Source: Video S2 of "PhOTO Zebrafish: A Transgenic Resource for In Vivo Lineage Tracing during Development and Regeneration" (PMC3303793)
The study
The authors made transgenic zebrafish that express a blue fluorescent protein and the green-to-red photoconvertible protein Dendra2 in membranes and nuclei, so that chosen cells can be marked with light and followed.

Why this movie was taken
To show tracking of a few chosen nuclei in a living heterozygous PhOTO-N embryo, from late gastrulation (>80% epiboly) to early segmentation, animal pole view. Three cells were photoconverted at the start: two in the enveloping layer (EVL) and one in the epiblast. Spheres are software markers of segmented nuclei: red and orange for EVL, white for epiblast. One EVL cell's membrane (around the orange marker) is segmented in enhanced blue. (A) Markers and membrane over bright field. (B) The same over fluorescence: membranes (memb-Cerulean) blue, unconverted nuclei (H2B-Dendra2) green; projection of about 10.5 µm depth. (C) Markers and membrane alone, zoomed. Printed clock 00h:00m to 05h:56m; about 10 distinct frames, so roughly 40 min apart. Scale bars 50 µm.

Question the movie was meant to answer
What do the marked cells do over these six hours, and where are they relative to their neighbours?

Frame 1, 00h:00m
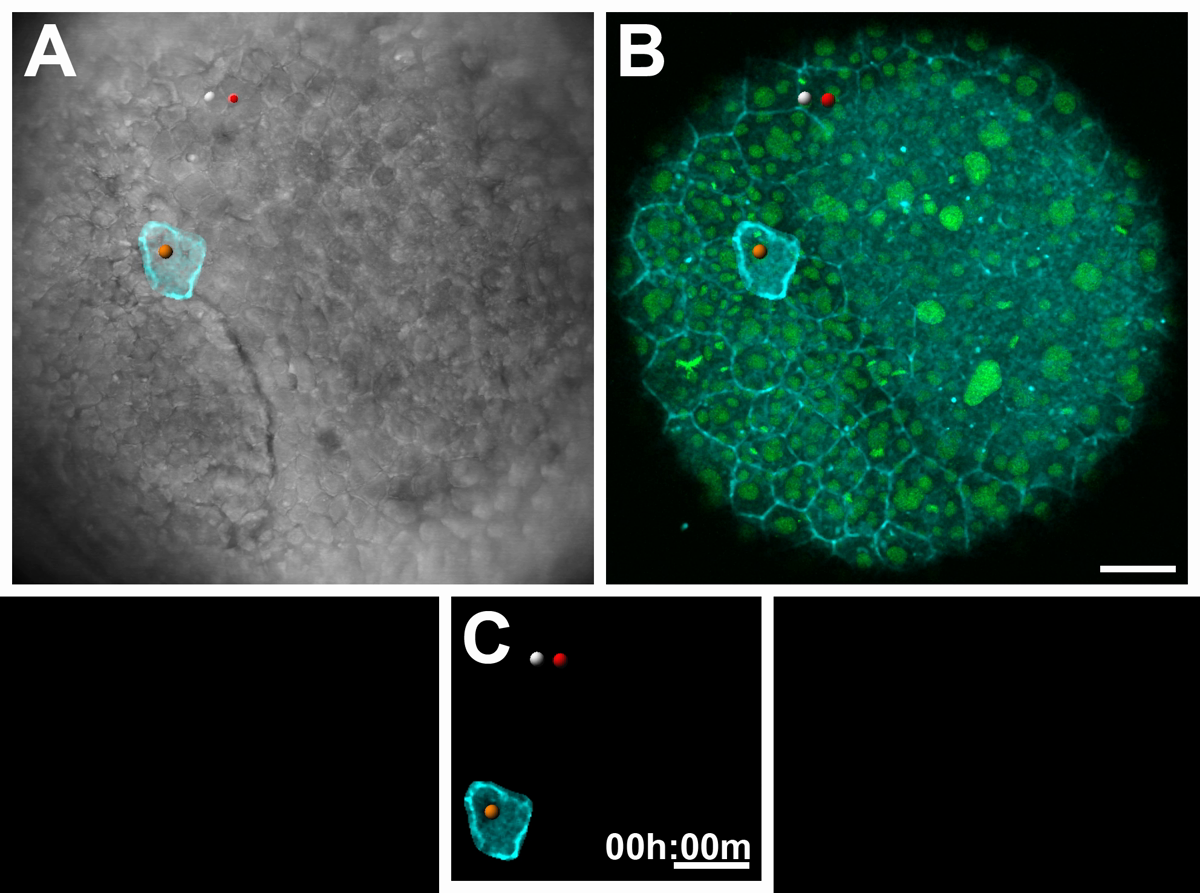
The zebrafish embryo is finishing gastrulation, seen from the animal pole. The enveloping layer (EVL) covers it as a one-cell-thick, flat epithelium sealed by tight junctions. Beneath lie the smaller, loosely packed epiblast cells, and under all of them the yolk syncytial layer, whose nuclei share one cytoplasm. From other work, EVL cells keep their neighbours fairly well while the sheet spreads over the yolk, whereas deep cells intercalate, converge and divide. Marking one epiblast and two EVL nuclei tests how the two layers move relative to each other.

At this moment memb-Cerulean outlines broad EVL polygons, with small H2B-Dendra2 epiblast nuclei crowded beneath them. The outlined EVL cell, roughly 45–50 µm across, has the stretched, angular shape of a squamous cell under tension. Proliferation continues: a few nuclei are condensed into bright bars or irregular clumps, as in mitosis. On the other side, large nuclei lie in haze without clear borders; these may be yolk syncytial nuclei where deep cells are thin, or EVL nuclei in a membrane cut face-on.

The white-marked epiblast cell starts only about 15 µm laterally from the red-marked EVL cell, so any later separation will report slip between layers. The orange-marked EVL cell sits about 110 µm from the red one, giving a reference within the sheet.

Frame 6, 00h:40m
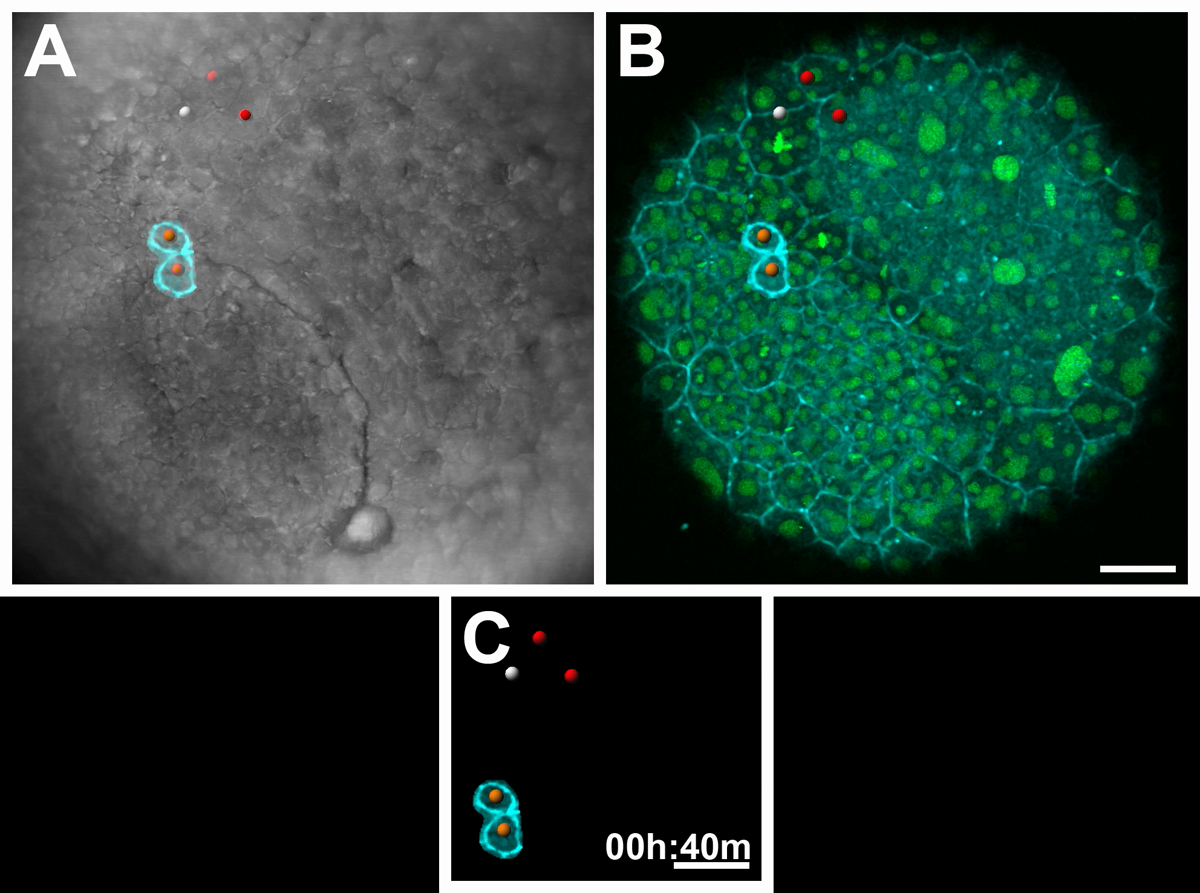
Both marked EVL cells have divided, while the epiblast cell remains single. The orange pair looks recently born: its nuclei are about 23 µm apart and still small and compact, and memb-Cerulean outlines two rounded daughters with a cleft and a bright shared border. Together they cover about a quarter less area than the angular mother, suggesting they have not yet re-flattened after mitotic rounding. The red daughters' nuclei are about 34 µm apart and already large and round, so that cell probably divided earlier. In other work, oriented EVL divisions relieve stress in the spreading sheet (PMC8034978); here that is only a possibility.

The layers are already slipping. The epiblast cell has moved about 19 µm, whereas the midpoints of the EVL pairs shifted only about 4–6 µm, so the cell now lies roughly 31 µm from the red midpoint. Underneath, crowded epiblast nuclei extend further toward the centre as the bright-field groove shifts the same way, probably reflecting deep-cell convergence. The rounded body at the groove's end remains unidentified.

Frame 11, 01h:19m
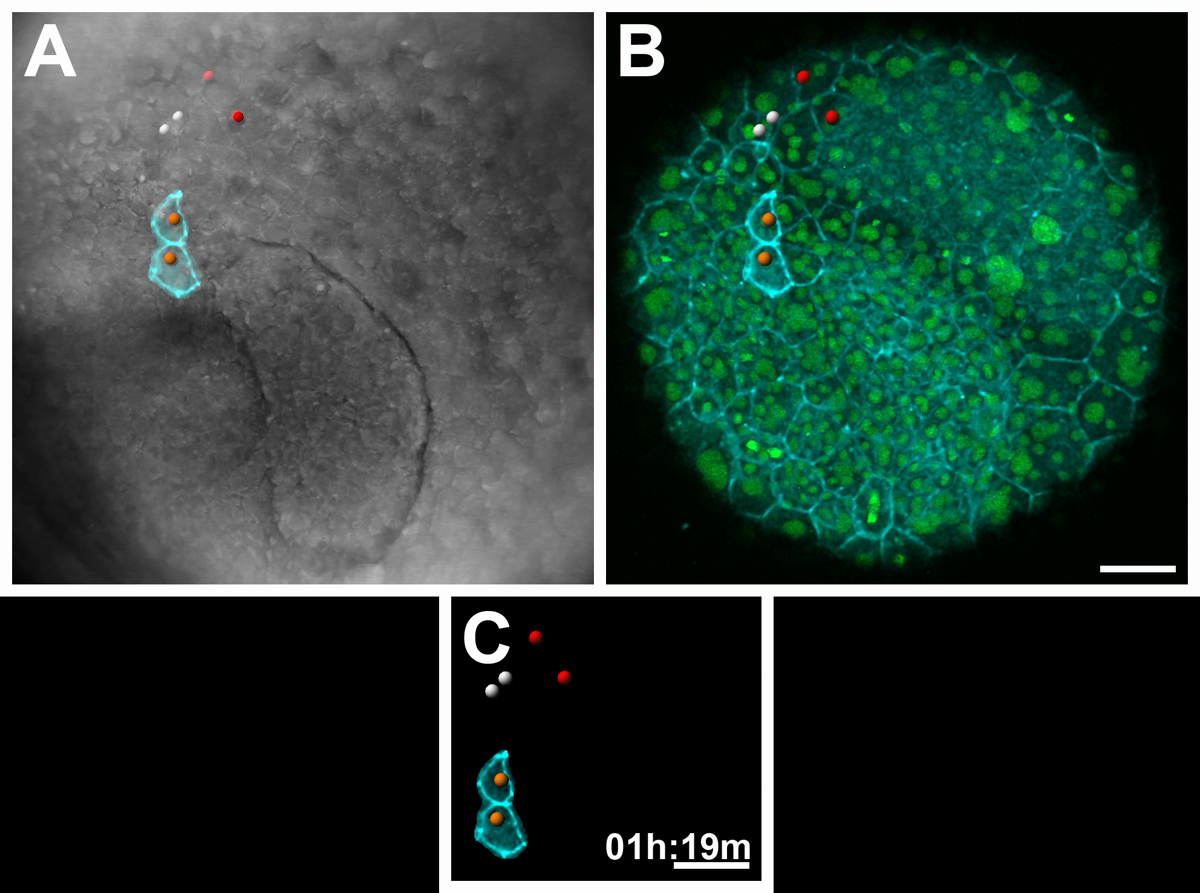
The marked epiblast cell is dividing or has only just divided, while the four EVL daughters have not divided again. Its two markers lie only about 12 µm apart, and in the companion recording of the same embryo (Video S1) its photoconverted chromatin still forms one elongated, nearly continuous streak. Their midpoint has moved roughly 12 µm, further from the red EVL pair (about 39 µm between midpoints, up from 31). The red pair shifted only about 4 µm, so the layers are still slipping, though the orange pair moved about 9 µm and the EVL is not motionless.

The orange daughters are re-flattening after mitosis, as suspected: memb-Cerulean shows their rounded outlines becoming larger and angular, with the pair lengthening to about 70 µm. They remain neighbours across one shared border, probably pulled into shape by junctional tension. Another EVL cell near the margin holds two linked masses of condensed chromatin about 12 µm apart along its long axis, as in anaphase.

Beneath, small deep-cell nuclei have spread into the formerly sparse centre as the groove has become a broad, curved front. This probably reflects advancing anterior axial or neural tissue. The rounded body is no longer evident.

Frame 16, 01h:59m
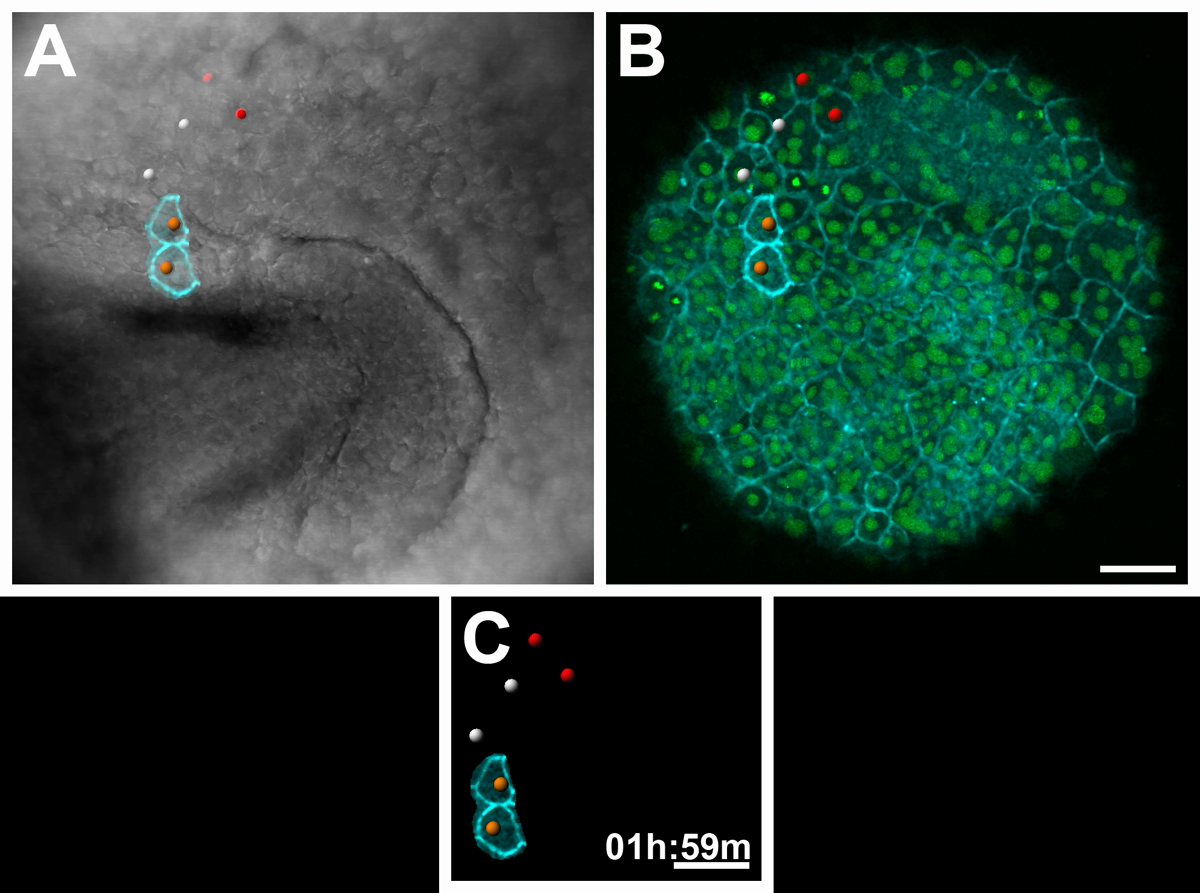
The two epiblast daughters have separated widely, while both EVL sister pairs stay together. The epiblast nuclei have gone from about 12 to 41 µm apart. By nearest position, one moved only about 7 µm while its sister travelled roughly 32 µm toward the orange pair. Such unequal displacement could mean that neighbours intercalated between the sisters, or that local tissue flow carried one off first; unmarked neighbours are not followed, so the movie does not decide. Known deep-cell behaviour allows either, since weak, remodelling contacts permit neighbour exchange.

By contrast, the red sisters remain about 32 µm apart with almost no net movement, and the orange midpoint shifts only about 5 µm. The orange daughters still share one border. Their outline has not lengthened further, but it has broadened until together they again cover about the area of their mother, so re-flattening after mitosis is nearly finished.

Where the marginal EVL cell was in anaphase, memb-Cerulean now outlines two small, rounded neighbouring cells lying along the same axis, consistent with its division. Beneath the sheet, the curved tissue front has advanced about 40 µm at its leading edge, probably reflecting continued shaping of the anterior embryonic axis.

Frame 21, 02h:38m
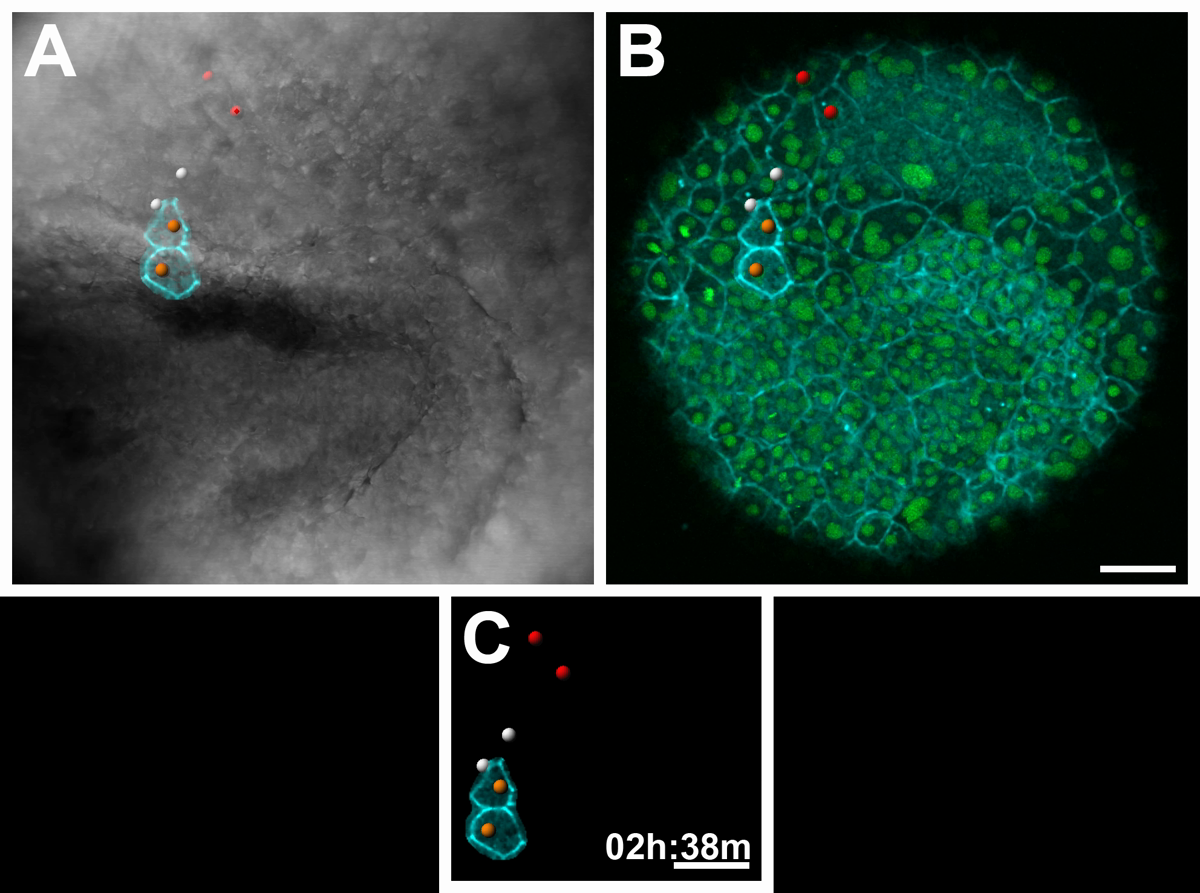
The epiblast daughters are now moving together toward the dense anterior tissue, while the EVL above them barely moves. By nearest position, both travelled the same way, about 33 and 21 µm. Their midpoint shifted roughly 27 µm and now lies about 73 µm from the red pair's midpoint, up from 53. The leading epiblast nucleus has reached the edge of the nearer orange daughter's outline. The midpoints of both EVL pairs shifted only about 2 µm, and the orange sisters still share their border. This coordinated migration suggests deep-cell convergence toward the forming neural axis, sliding under a junction-bound EVL.

The sisters have closed from about 41 to 27 µm, which fits unequal timing within one tissue stream better than lasting dispersal by intercalation.

Beneath, the curved front has advanced another 20 µm or so, and its inner crease further, consistent with continued anterior axis shaping. Condensed chromatin in other nuclei shows that division continues.

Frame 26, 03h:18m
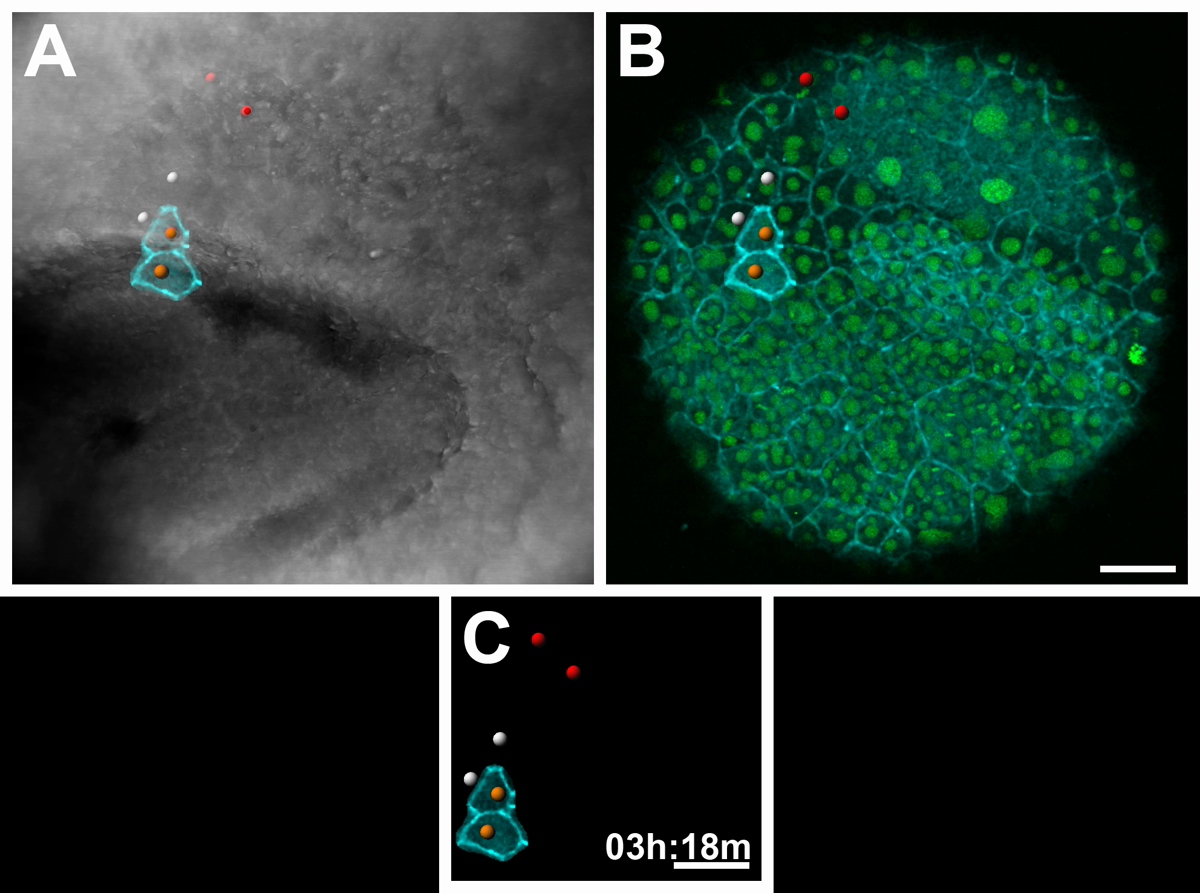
The epiblast daughters have slowed but still move with the tissue, so the layers keep slipping at a reduced rate. Their midpoint advanced about 9 µm, against 27 µm before, and lies roughly 84 µm from that of the red EVL pair. The leading nucleus went further (about 12 versus 7 µm), reopening their gap to 33 µm, which fits uneven motion within one stream. It now lies just outside the nearer orange daughter's outline, alongside that cell rather than beneath it.

The EVL pairs shift only about 3–5 µm, but the orange sisters change shape: memb-Cerulean shows the farther one broadening and the nearer tapering around their shared border. Neighbours probably pull unequally on their junctions. A marginal nucleus has clumped, bright chromatin, probably prometaphase.

The curved front advances about 25 µm, consistent with anterior axis growth. More large nuclei appear in the sparse region; if yolk syncytial, they probably moved into the imaged depth, since those nuclei are known to stop dividing before gastrulation.

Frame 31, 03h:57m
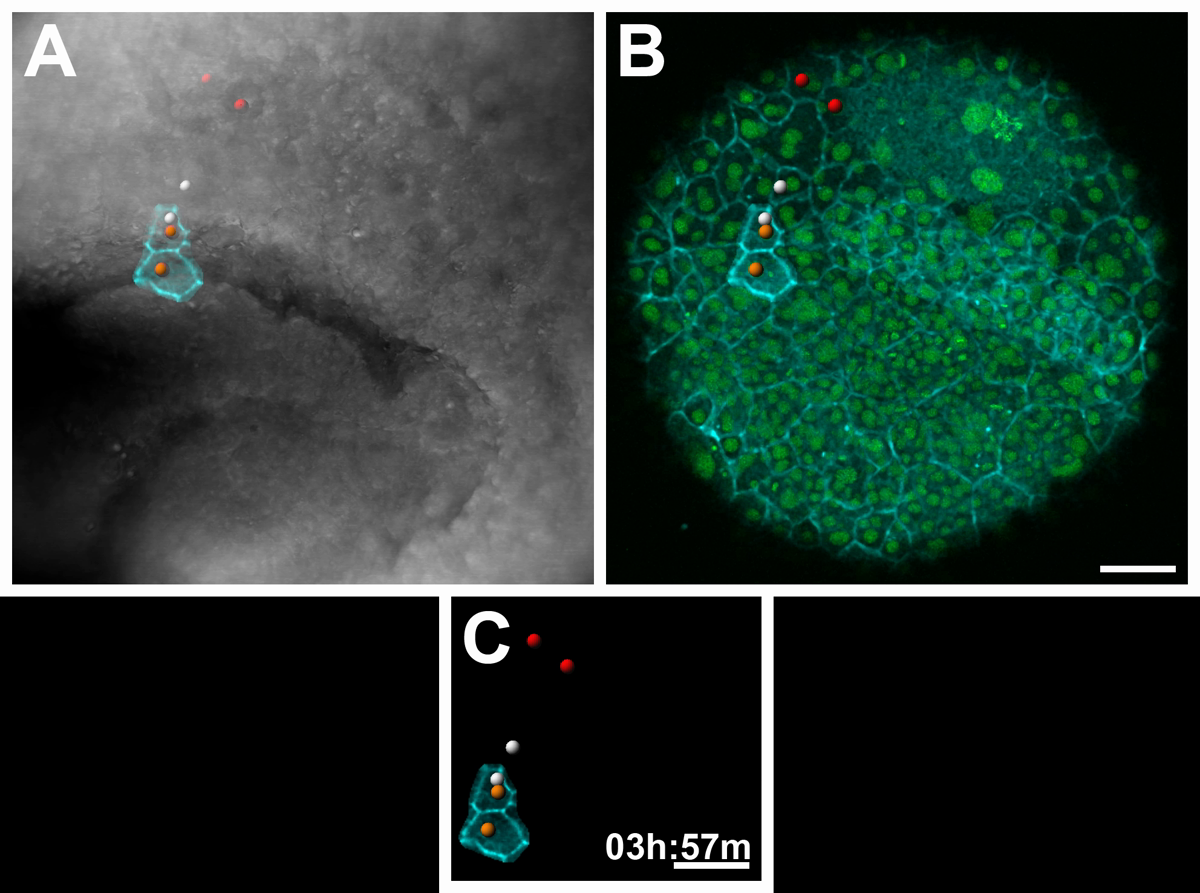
The epiblast daughters are still sliding beneath the EVL, but their path has turned. They moved about 18 and 10 µm, mostly sideways toward the curved tissue front's leading side, so their midpoint shifted 14 µm while its distance from the red midpoint fell slightly, to 80 µm. The leading nucleus now sits inside the nearer orange daughter's outline, about 8 µm from that cell's own nucleus in projection, so the deep cell is passing under it. The turn probably reflects local flow around the growing anterior tissue.

The EVL midpoints moved only 1–4 µm, though the red sisters closed from about 32 to 28 µm. The orange pair kept its shared border.

In the sparse region, a spread cluster of condensed chromosomes about 20 µm across lies beside a large intact nucleus, probably a large cell in prometaphase. Because yolk syncytial nuclei should be postmitotic by now, this favours large EVL cells there over a syncytial origin. Beneath, the front advanced about 20 µm as its groove narrowed, consistent with continued anterior shaping.

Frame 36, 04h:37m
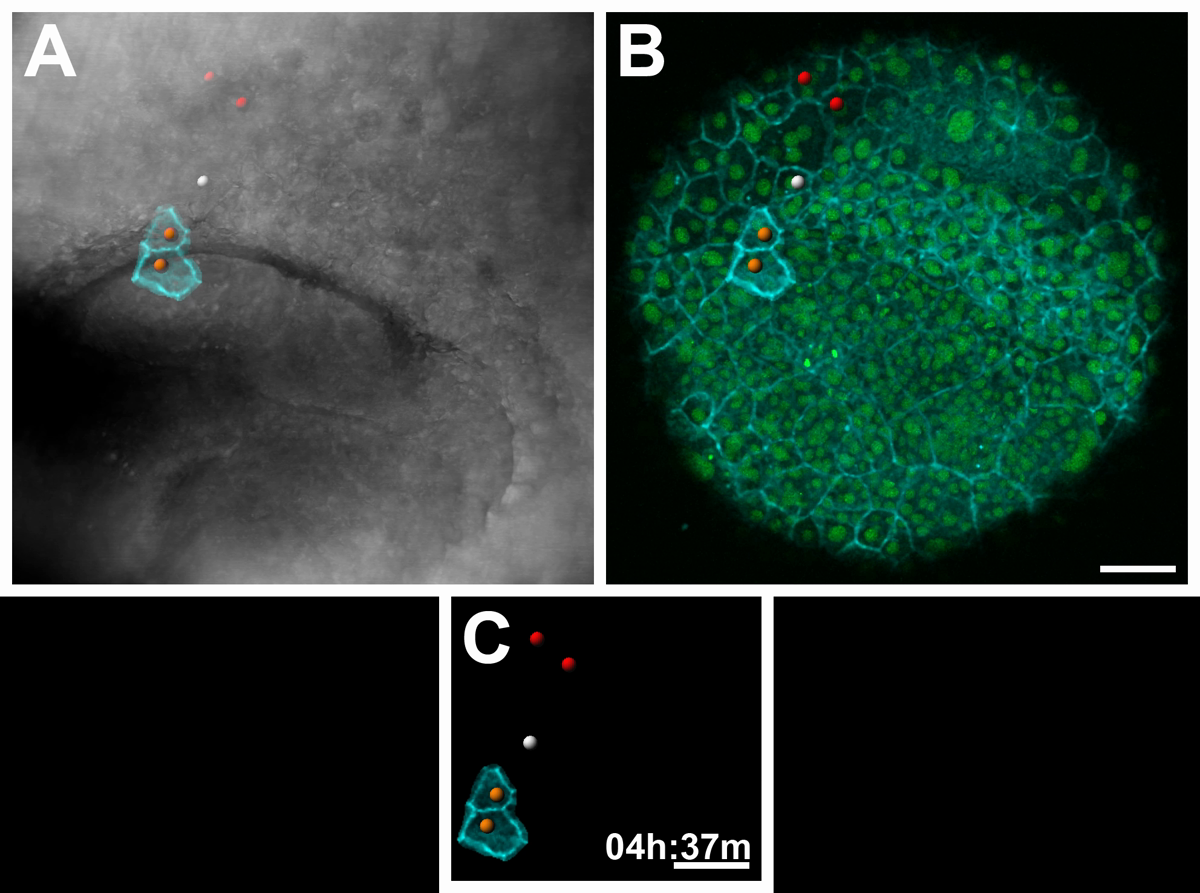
The deep tissue keeps sliding beneath an almost stationary EVL, but only one marked epiblast daughter can still be followed. By nearest position it is the one that lay clear of the orange pair. It moved about 12 µm, again sideways toward the curved front's leading side, so the turn seen earlier persists. Its sister, last seen under the nearer orange daughter, has no marker. The photoconverted signal of both daughters had been shrinking and dimming for hours in the companion recording (Video S1), so it probably fell below detection, perhaps helped by a change in depth; nothing here shows that the cell died.

The EVL midpoints move 2 µm or less. The orange sisters keep their shared border, while their nuclei close from about 26 to 22 µm and the nearer outline becomes more triangular, a modest junctional adjustment.

Beneath, the tissue front advances only about 10 µm, but creases now define a smooth, rounded lobe, perhaps a growing optic or forebrain primordium. Small, crowded deep nuclei extend further into the sparse region. The prometaphase figure there is gone, so its outcome is unresolved. Near the centre, two small, bright chromatin plates about 20 µm apart look like late anaphase; that spacing is wide for the crowded deep cells, so the dividing cell is probably in the EVL.

